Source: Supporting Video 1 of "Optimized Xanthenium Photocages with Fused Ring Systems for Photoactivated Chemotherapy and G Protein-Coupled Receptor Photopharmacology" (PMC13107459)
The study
The authors make light-removable chemical cages that absorb green to red light, attach them to drugs or receptor ligands, and test them in cells and tumour models.

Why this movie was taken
It tests a caged form (X590-WY, 5 µM) of WAY-161503, an agonist of the serotonin 5-HT2C receptor, a Gq-coupled receptor. Live HEK293T cells transiently expressing the receptor are loaded with the calcium indicator Fluo-4 (488 nm excitation, 500-540 nm detection; shown in false colour from dark purple to yellow, brighter with more calcium). A laser scanning confocal microscope images the cells and irradiates a predefined point for 0.5 s at full laser power. An arrow marks the irradiation point; its colour gives the laser (green 552 nm, red 638 nm). Printed labels read 'before uncaging' and 'after uncaging'. Playback is 25x speed; no clock is printed. The scale bar is probably 50 µm, as in the paper's corresponding figure.

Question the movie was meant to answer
Does the Fluo-4 signal change after irradiation, and if so in which cells and when?

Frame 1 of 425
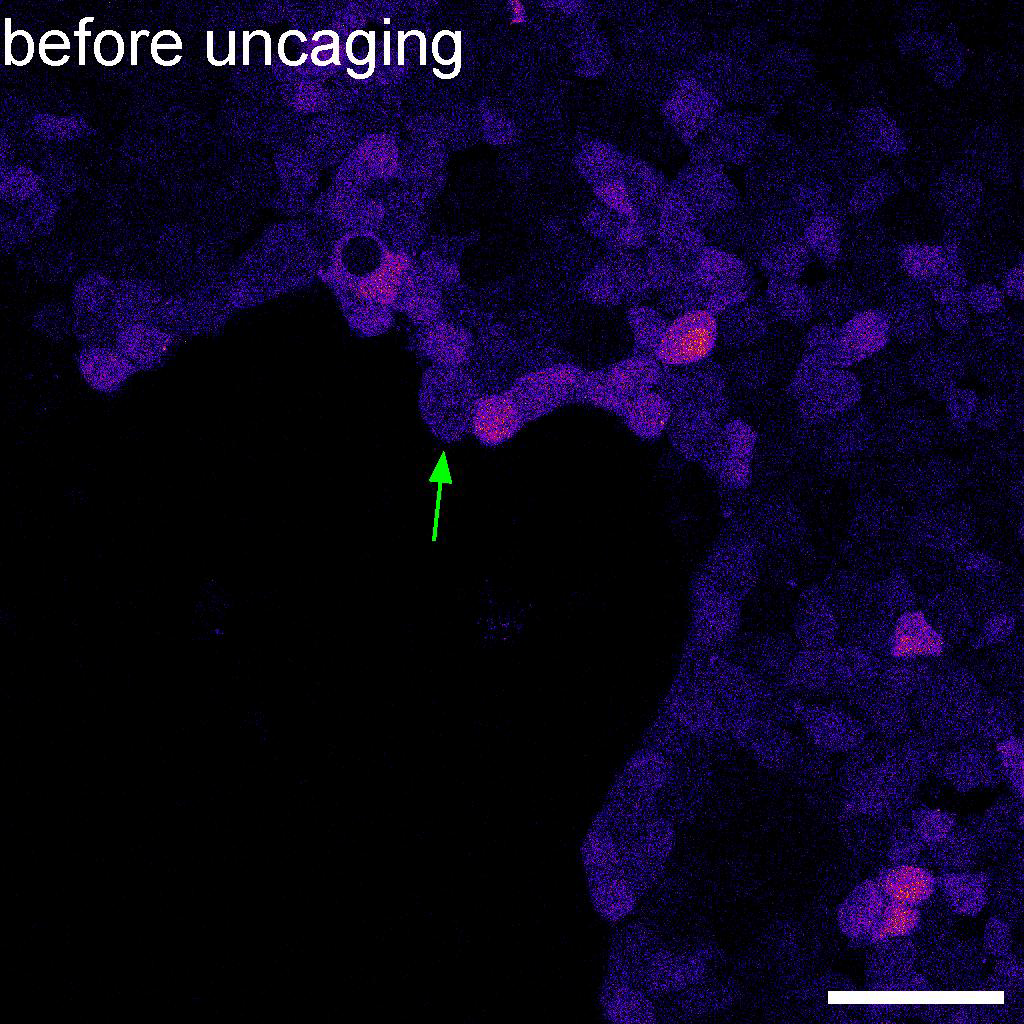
These HEK293T cells are at rest, keeping cytosolic calcium low while the caged agonist sits in the medium without evident effect. Most of the sheet, including the cell at the arrow tip on the edge of a cell-free gap, gives only dim Fluo-4 signal. A few scattered cells are brighter, among them that cell's immediate neighbour. Because Fluo-4 is not ratiometric, one frame cannot tell whether they hold more calcium, took up more dye, or are rounder and thicker.

In resting cells generally, pumps move calcium out across the plasma membrane and into the endoplasmic reticulum. When an agonist binds 5-HT2C, Gq activates phospholipase C-β, which makes IP3; IP3 opens receptor channels on the reticulum, and the released calcium would brighten Fluo-4 within seconds. Transient transfection gives uneven receptor levels, so neighbours may respond very differently, and Fluo-4 does not show which cells carry the receptor.

The 552 nm pulse at the arrow should break the cage and free WAY-161503 locally. The test is whether calcium then rises first near that point and later farther away, as expected if agonist diffuses outward. A rise confined to the irradiated cell could instead reflect light damage, so the timing in its neighbours will matter.

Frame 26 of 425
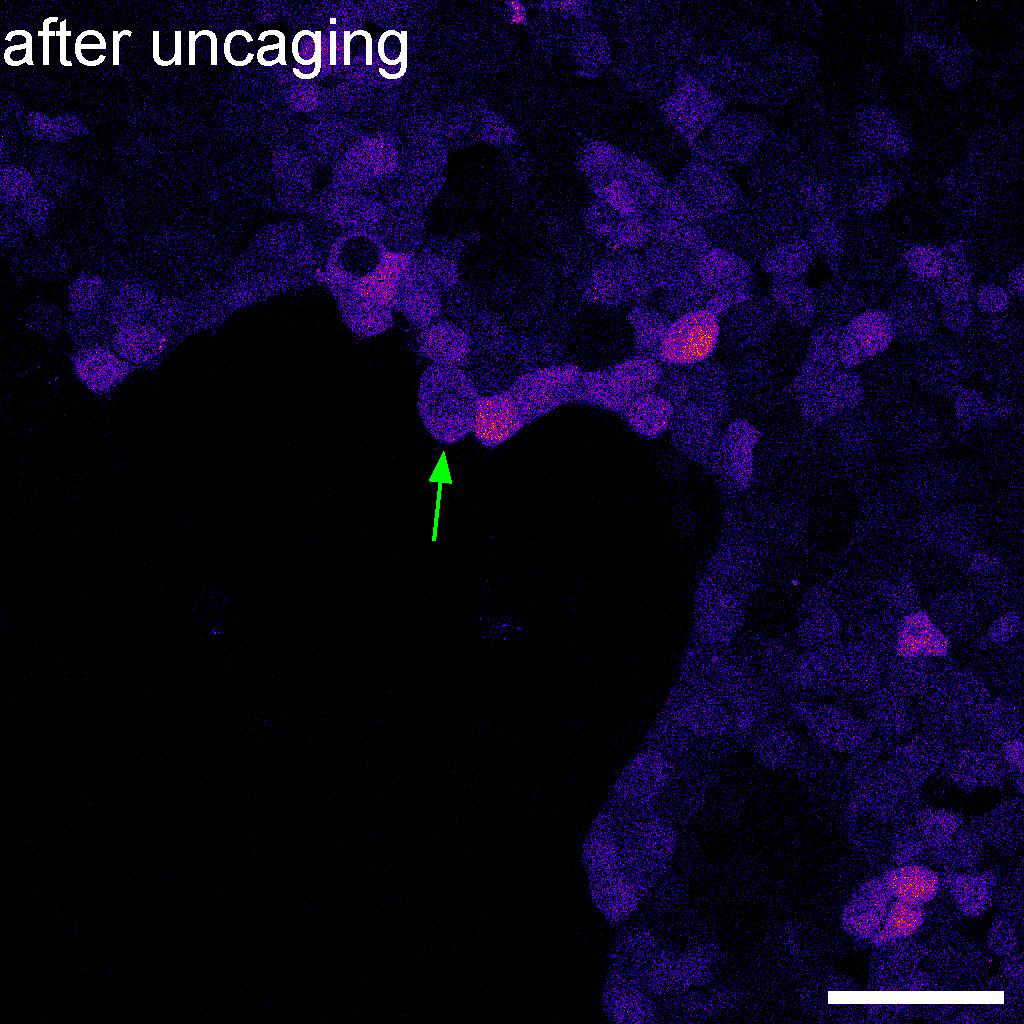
Through the pre-pulse baseline most cells hold calcium steady: their Fluo-4 signal only flickers, and no wave crosses the sheet. A few are active without any uncaging light, however: a cell more than 100 µm from the target (if the bar is 50 µm) loses over a third of its signal, as if finishing a transient, and a faint cell deeper in the sheet fades too. Some spontaneous activity therefore precedes the pulse. The caged agonist causes no general response under 488 nm scanning, either because the cage blocks receptor activation or because the cells respond too weakly to see. The scattered bright cells stay bright throughout, which argues against brief calcium spikes and fits uneven dye loading, cell thickness or a sustained higher resting calcium.

In the first view labelled after uncaging, the cell at the arrow tip is already about a third brighter across its body than just before the pulse, well outside its earlier flicker, while distant cells show no rise. Its bright neighbour is at most marginally brighter. This could be the start of IP3-driven release from the endoplasmic reticulum as freed WAY-161503 reaches 5-HT2C at the highest local dose. Light damage could also produce it. Whether it grows and reaches neighbours will decide.

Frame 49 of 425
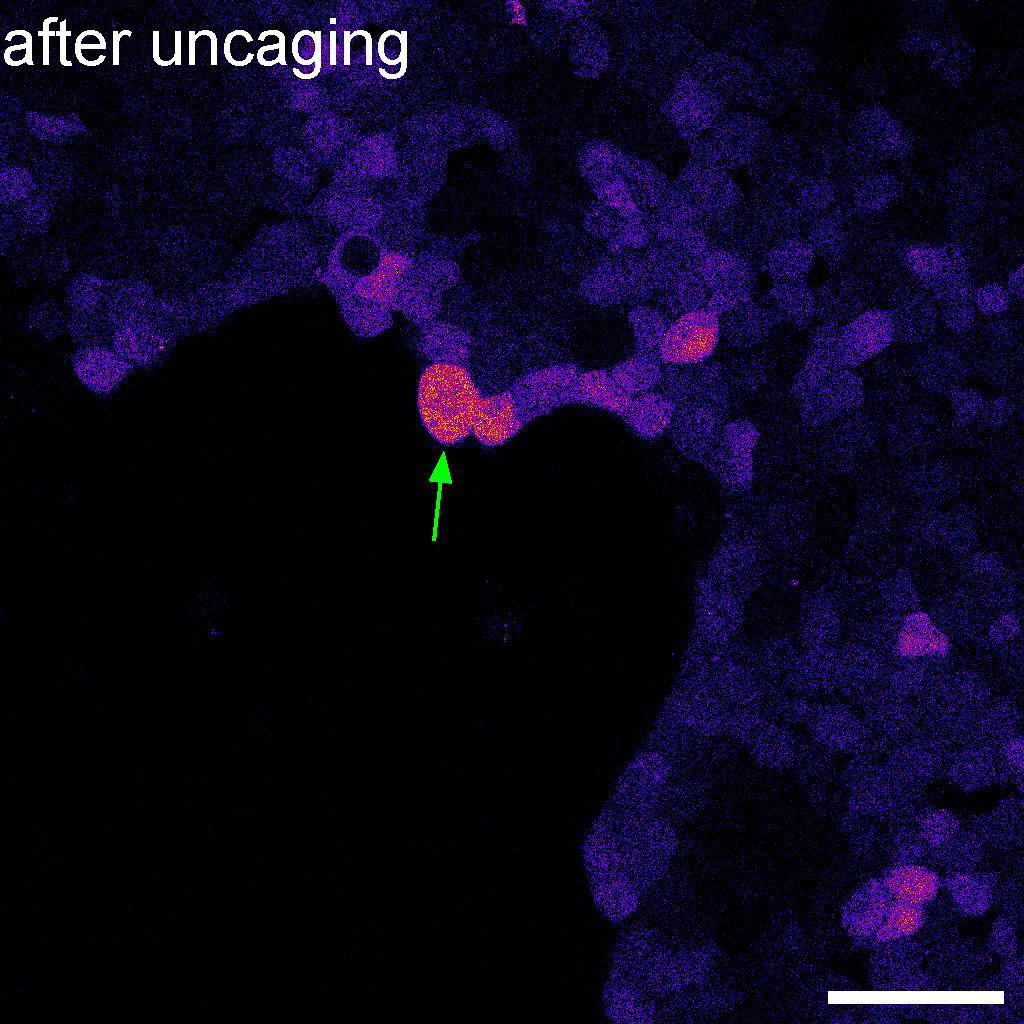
The cell at the arrow tip is now in a strong, still-building calcium rise: its Fluo-4 signal climbs steadily across the whole interval to about six times its resting level and fills the cell body, so the early brightening was its real onset. Freed WAY-161503 is probably driving 5-HT2C and Gq to keep making IP3, so that release from the endoplasmic reticulum, perhaps with calcium entry, outpaces the pumps.

Its already bright neighbour starts about two frames later and gains about two thirds. A cell a few cell widths along the gap edge, roughly 40 µm away if the bar is 50 µm, starts about three frames after that and gains a similar fraction. The cell touching the target on its other side stays dim, as does most of the sheet. Onset in order of distance fits something diffusing from the target, and the skipped cells fit uneven receptor expression and argue against simple spread by contact.

The irradiated cell keeps its outline and its dye, which argues against gross rupture. Subtler light damage remains possible, however, and ATP leaking from a stressed cell could also activate neighbours.

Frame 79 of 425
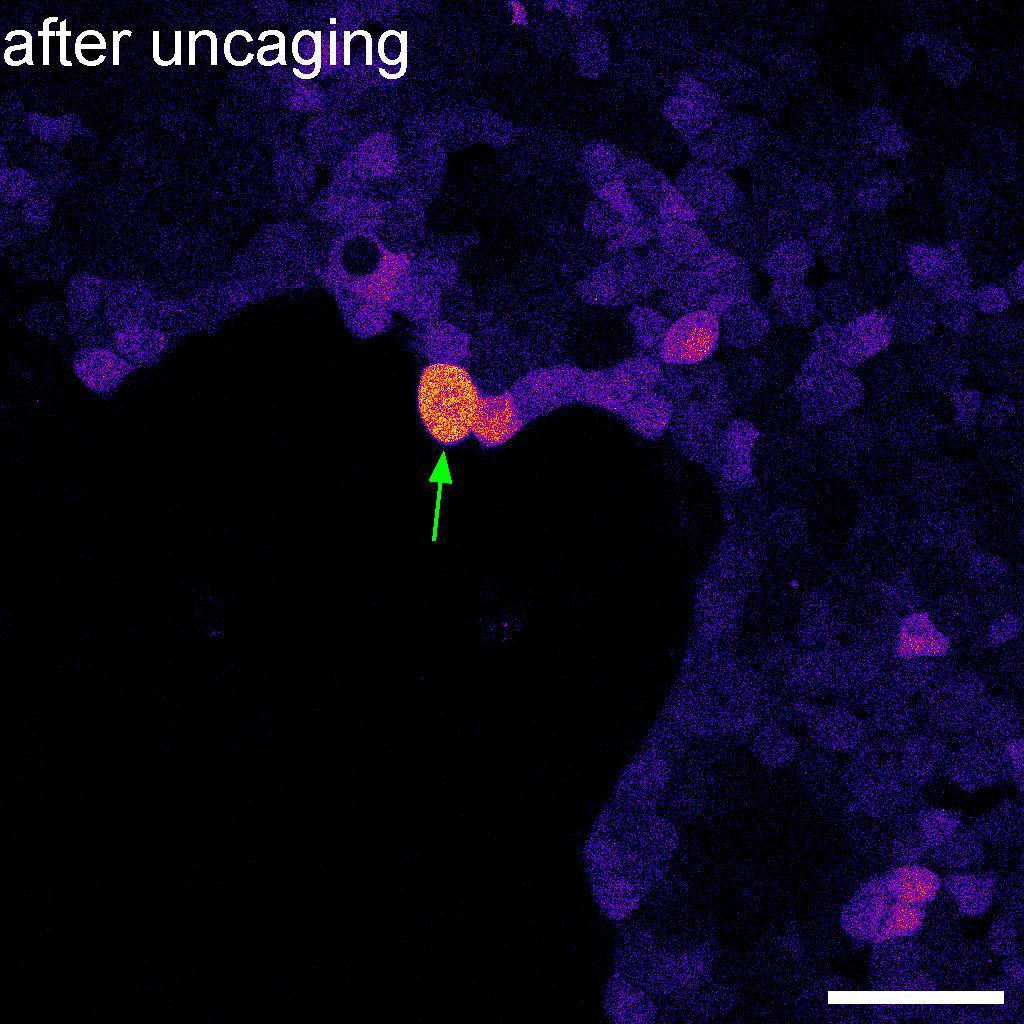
The three responding cells now part ways. Calcium in the target climbs further and stays high, with smaller increments late in the interval. Its bright neighbour also gains a little more and then levels off at nearly twice its resting signal, without declining. The cell farther along the gap edge peaks near the start and falls most of the way back. In that cell, pumps are probably outpacing release as diffusing agonist thins out and IP3 is broken down; receptor desensitization could contribute.

Persistence in the other two needs more explanation, because agonist freed by a 0.5 s pulse should dilute quickly in open medium. They may have received the largest doses and carry many receptors, with store-operated entry sustaining calcium, or caged compound held in or on the cells may have been released there. Light damage that lets calcium leak in could explain the target, although it neither blebs nor loses dye; the neighbour would then need a shared injury or a released messenger such as ATP. The slowing could also reflect Fluo-4 nearing saturation.

A cell on the other flank of the sheet, roughly 80 µm away, rises by about half and recovers, and one in the cluster beyond the gap edge begins a weak rise. No wave spreads through the cells between.

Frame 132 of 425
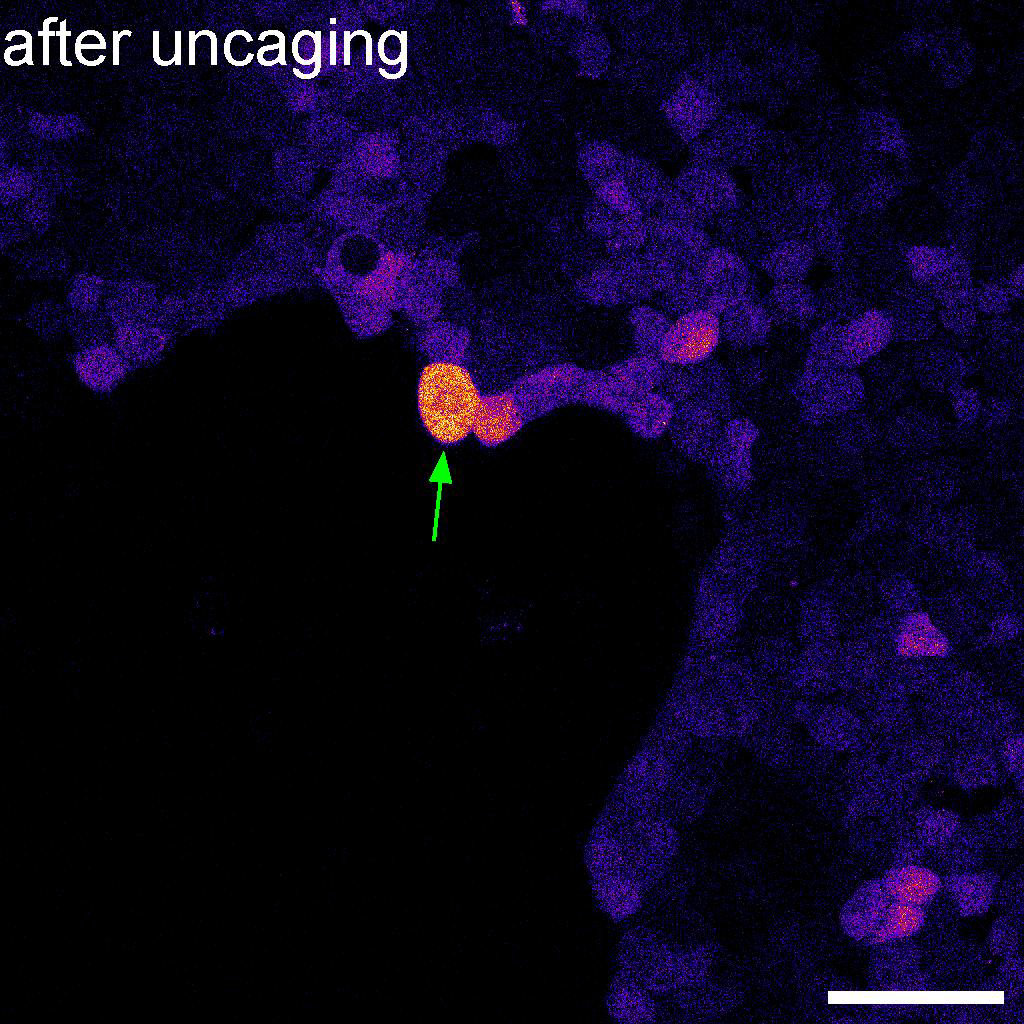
The irradiated cell has settled into a sustained calcium plateau: its Fluo-4 signal stays high and gains only a few percent. Because endoplasmic reticulum stores are finite and pumps keep exporting calcium, such a plateau usually needs continuing entry from the medium. That entry is probably store-operated, following Gq-driven store depletion, but a light-induced membrane leak would do the same. In HeLa cells overexpressing a Gq-coupled histamine receptor, rising agonist dose turns calcium oscillations into a sustained rise, and cell density shifts HEK293 cells between the two patterns as well [PMC4580325]. The lack of spiking here therefore fits a strong receptor drive, without excluding damage. The cell keeps its smooth outline and dye, so it has not lysed.

The bright neighbour also holds a plateau and creeps slightly higher, while the cell along the gap edge finishes its return to baseline. The cell in the cluster beyond the gap edge peaks at about one and a half times its resting signal early on and recovers, a weak transient its neighbours do not share. A cell touching the distant bright cell brightens slowly and faintly. The strong, lasting response remains local.

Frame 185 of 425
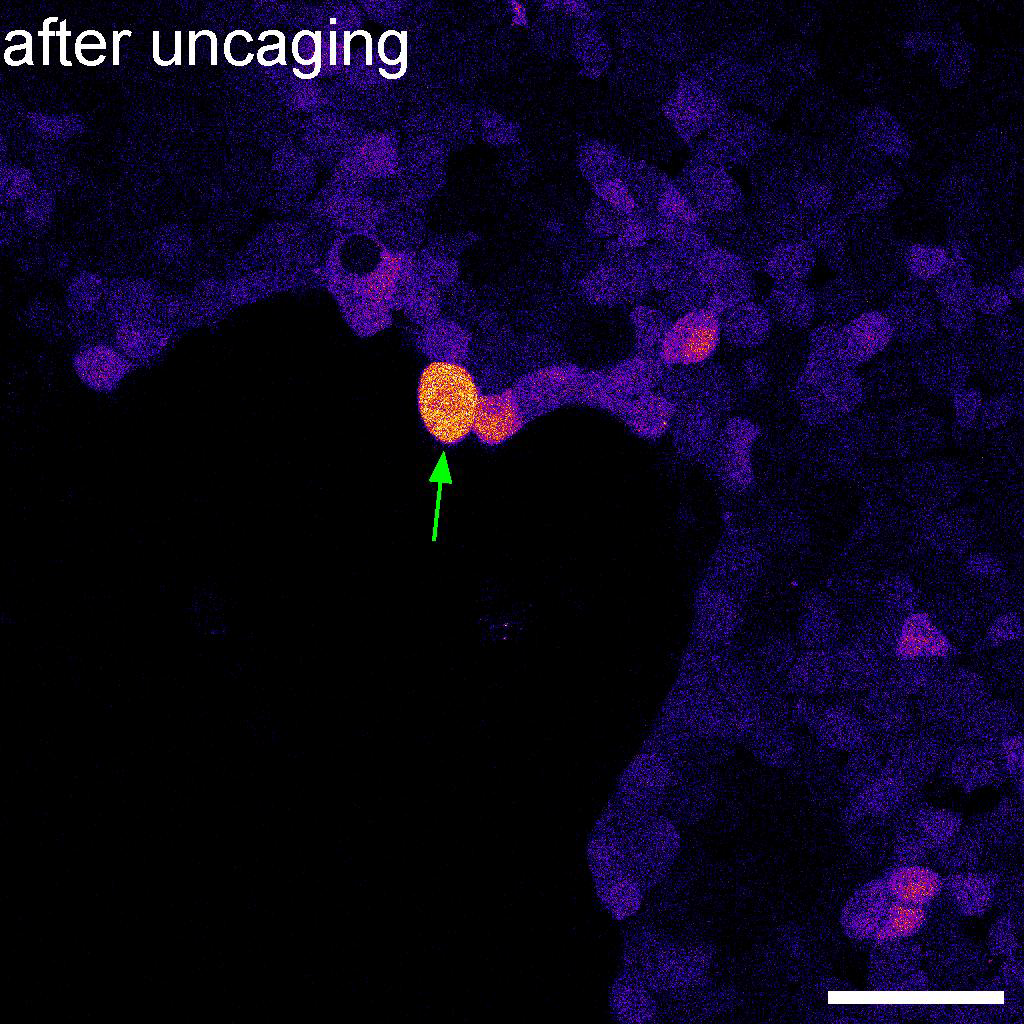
A cell near the distant bright cell, roughly 90 µm from the target if the bar is 50 µm, fires a brief calcium transient. Its Fluo-4 signal appears abruptly midway through the interval, then fades almost to baseline. Such a transient probably reflects a burst of release from the endoplasmic reticulum, cleared by pumps. Weak, late activation by spreading agonist could cause it, but a small molecule should cover that distance within seconds, and most cells in between stay quiet. A spontaneous spike or local ATP release is therefore at least as likely. Another cell in the cluster beyond the gap edge brightens slightly at the end, too recently to call a response.

The irradiated cell holds its plateau, with only a marginal gain, and its bright neighbour stays elevated. Both keep their dye without blebbing. The contrast between this transient and the target's persistent signal suggests sustained calcium supply in the target, but cannot separate receptor-driven entry from a light-induced leak.

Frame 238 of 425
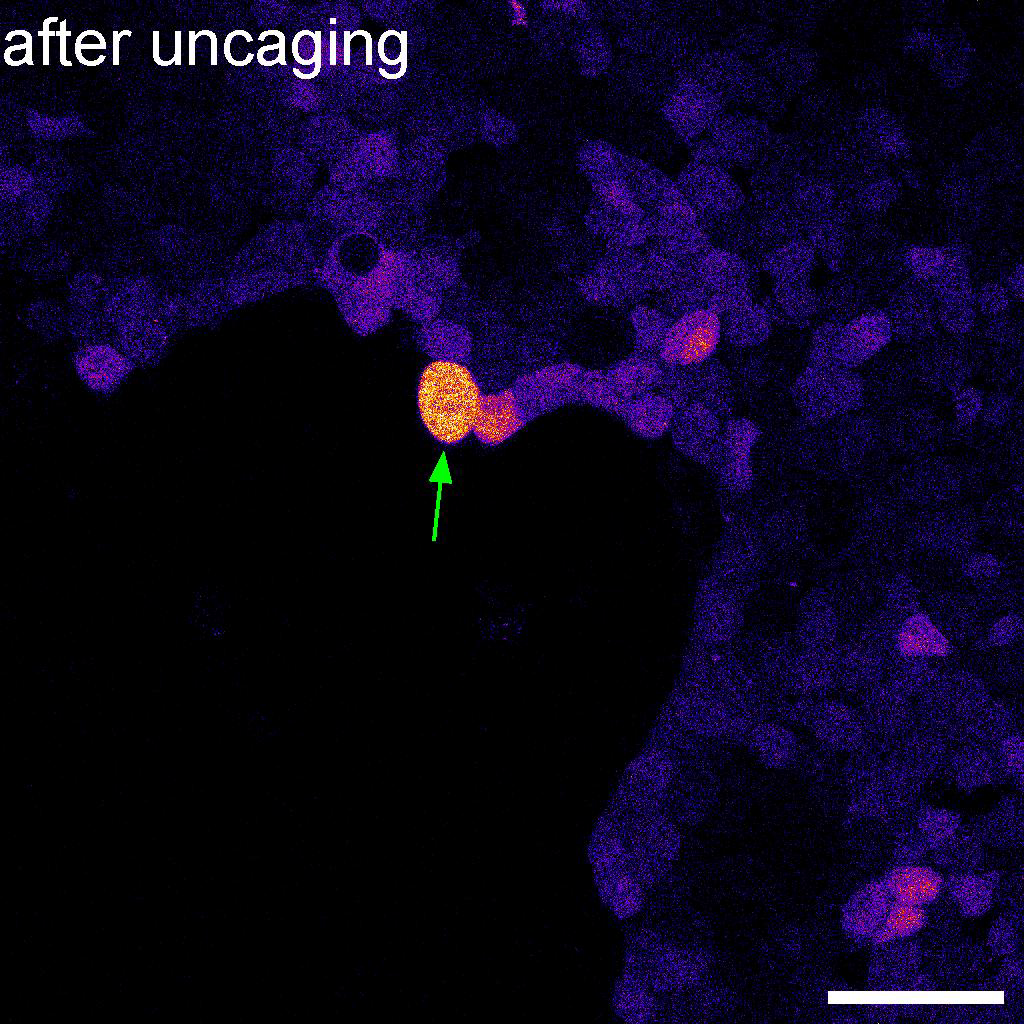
A cell in the cluster beyond the gap edge, roughly 85 µm from the target if the bar is 50 µm, now completes a strong calcium transient. It is the one that was just starting to brighten, and it had already made a weaker rise earlier, so this is its second and larger event. Its Fluo-4 signal climbs to about four times its resting level, holds briefly, then falls back nearly to baseline over a similar time. This fits a burst of endoplasmic reticulum release that closes itself off, after which pumps restore low calcium. The cells touching it stay dim, so the signal does not pass on.

Repeated, irregular transients in one cell could reflect weak activation by residual agonist in a receptor-rich cell, but spontaneous activity remains equally plausible.

The irradiated cell stays on its plateau and its bright neighbour stays elevated, both with intact outlines. Distant cells can clearly recover, so the target's failure to do so still points to sustained receptor drive or a light-induced leak.

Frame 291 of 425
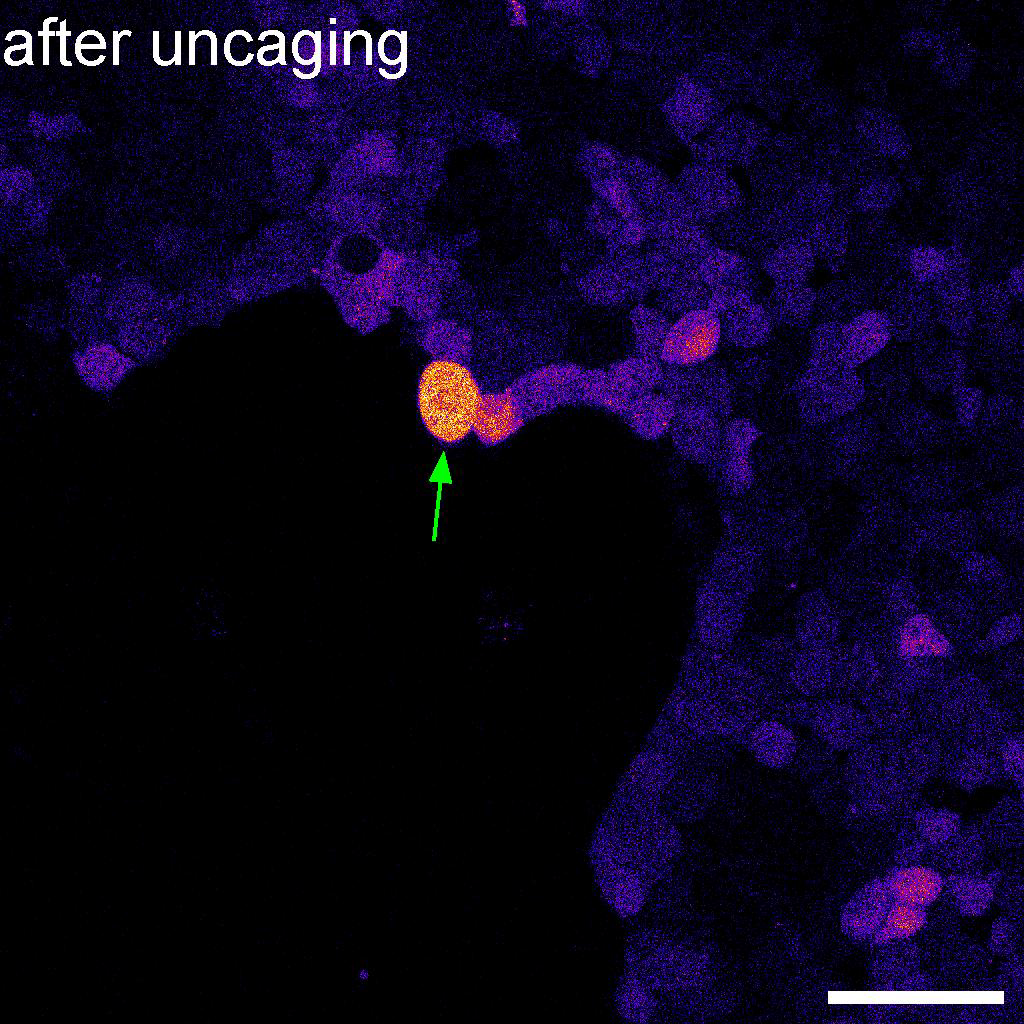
The target and its neighbour hold steady over this interval. The irradiated cell stays on its calcium plateau and its neighbour remains at about twice its resting signal, with Fluo-4 varying only slightly in both. The cluster beyond the gap edge, including the cell that spiked earlier, stays near baseline.

One new change is remote: a dim cell across the gap, roughly 135 µm from the target if the bar is 50 µm, doubles its signal over the first part of the interval and stays there, while the cells touching it do not. Nothing travels through the sheet toward it, so this is probably that cell's own calcium activity or a change in its height in the focal plane, rather than the front of a spreading response.

The target's stability means that calcium supply and removal remain closely balanced, probably through continuing entry from the medium, although a signal near Fluo-4 saturation could hide modest changes. The target keeps its smooth outline and dye, so any light-induced leak would have to be small and stable rather than progressing to rupture. That weakens the case for severe damage, but still does not separate a mild leak from lasting 5-HT2C drive.

